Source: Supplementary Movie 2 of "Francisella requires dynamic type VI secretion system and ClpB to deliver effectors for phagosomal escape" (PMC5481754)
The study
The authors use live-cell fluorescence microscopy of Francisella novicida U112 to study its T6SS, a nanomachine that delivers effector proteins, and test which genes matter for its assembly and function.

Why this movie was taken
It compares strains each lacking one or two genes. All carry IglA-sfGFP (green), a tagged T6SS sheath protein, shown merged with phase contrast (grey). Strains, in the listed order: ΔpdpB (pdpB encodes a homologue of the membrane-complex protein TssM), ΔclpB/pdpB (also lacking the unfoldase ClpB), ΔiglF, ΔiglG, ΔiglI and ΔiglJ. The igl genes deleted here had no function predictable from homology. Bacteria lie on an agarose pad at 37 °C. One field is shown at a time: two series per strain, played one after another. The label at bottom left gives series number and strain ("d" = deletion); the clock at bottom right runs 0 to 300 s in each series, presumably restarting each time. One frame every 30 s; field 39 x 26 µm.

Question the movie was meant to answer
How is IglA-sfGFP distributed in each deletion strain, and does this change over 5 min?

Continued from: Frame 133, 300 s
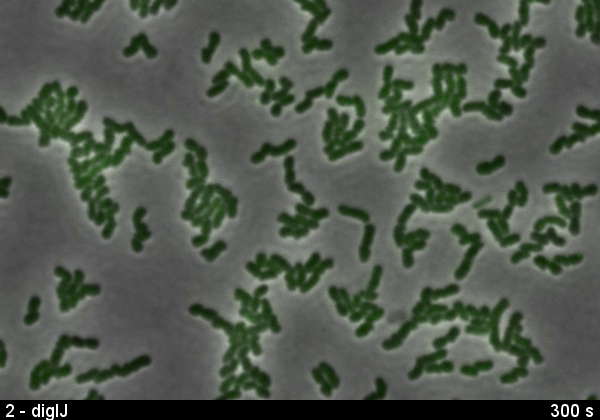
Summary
IglA-sfGFP reports the sheath protein of a contractile secretion machine. Free subunits fill the cytoplasm; assembled or contracted sheaths concentrate into a rod or focus. In T6SSs generally, a sheath polymerises from a membrane-anchored baseplate, contracts and is recycled by an unfoldase, here ClpB.

All six strains make IglA but leave most of it soluble. ΔpdpB (movie 0-50 s) stays diffuse, apart from rare stable spots. ΔclpB/pdpB (to 100 s) carries mostly polar foci that persist without new ones appearing, probably undissolved aggregates. In ΔiglF (102-150 s), one cell extends a short rod, condenses it and then loses most of it, and a second condenses and clears a patch. In ΔiglG (152-200 s), one focus grows and fades and another fades as its cell refills. These fit rare assembly, contraction and recycling. ΔiglI (202-250 s) shows only occasional stable foci, and ΔiglJ (252-300 s) a stable focus in each series, plus two faint, uncertain spots. Diffuse signal falls clearly in ΔclpB/pdpB, ΔiglI and ΔiglJ, most likely through photobleaching.

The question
IglA-sfGFP is mainly cytoplasmic in every strain (e.g. 0, 155, 227 and 300 s) and changes little over 5 min. ΔclpB/pdpB adds stable, mostly polar foci (75-100 s). The exceptions are a few dynamic foci in ΔiglF (125, 150 s) and ΔiglG (177, 200 s), with only weak hints in ΔiglJ (300 s).

The movie answers the distribution question clearly, and the change over time partly: 30-s sampling can miss brief sheaths, and the events are too few to rank strains reliably. It shows that efficient assembly is lost, but not which step fails. The parental strain is in a companion movie of the paper, where foci come and go in many cells. Effector delivery is not visible.

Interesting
1. Some ΔclpB/pdpB cells with large foci have dark cytoplasm (100 s), while many siblings have no focus. Deposits may sequester soluble IglA and pass to one daughter. The depletion is fairly convincing; inheritance is a guess. Foci in ΔclpB cells have been called aggregates elsewhere (PMC8208517). Test: follow lineages through division, and photobleach foci to measure exchange. Electron cryotomography could distinguish aggregates from contracted sheaths.

2. Rare ΔiglF and ΔiglG cells gather IglA and then release it, although a review lists both genes as required for assembly (PMC5924787). One ΔiglF cell (125 s) shows a rod of about 0.65 µm, its condensation, a 40% loss of cytoplasmic signal and partial refilling, much like a wild-type cycle. These proteins may thus promote assembly without being absolutely required. Confidence is good for that cell, moderate for the others. Test: image every few seconds in many cells, confirm the genotype of cells that assemble, and measure effector delivery.

3. Some foci persist despite ClpB, in ΔiglI (225, 250 s), ΔiglJ (275, 300 s), and single ΔiglF (125 s) and ΔiglG (177 s) cells, so ClpB may not clear every deposit. Persistence is clear; the cause is uncertain. Test: co-image ClpB and IglA for longer, checking whether ClpB reaches these foci.

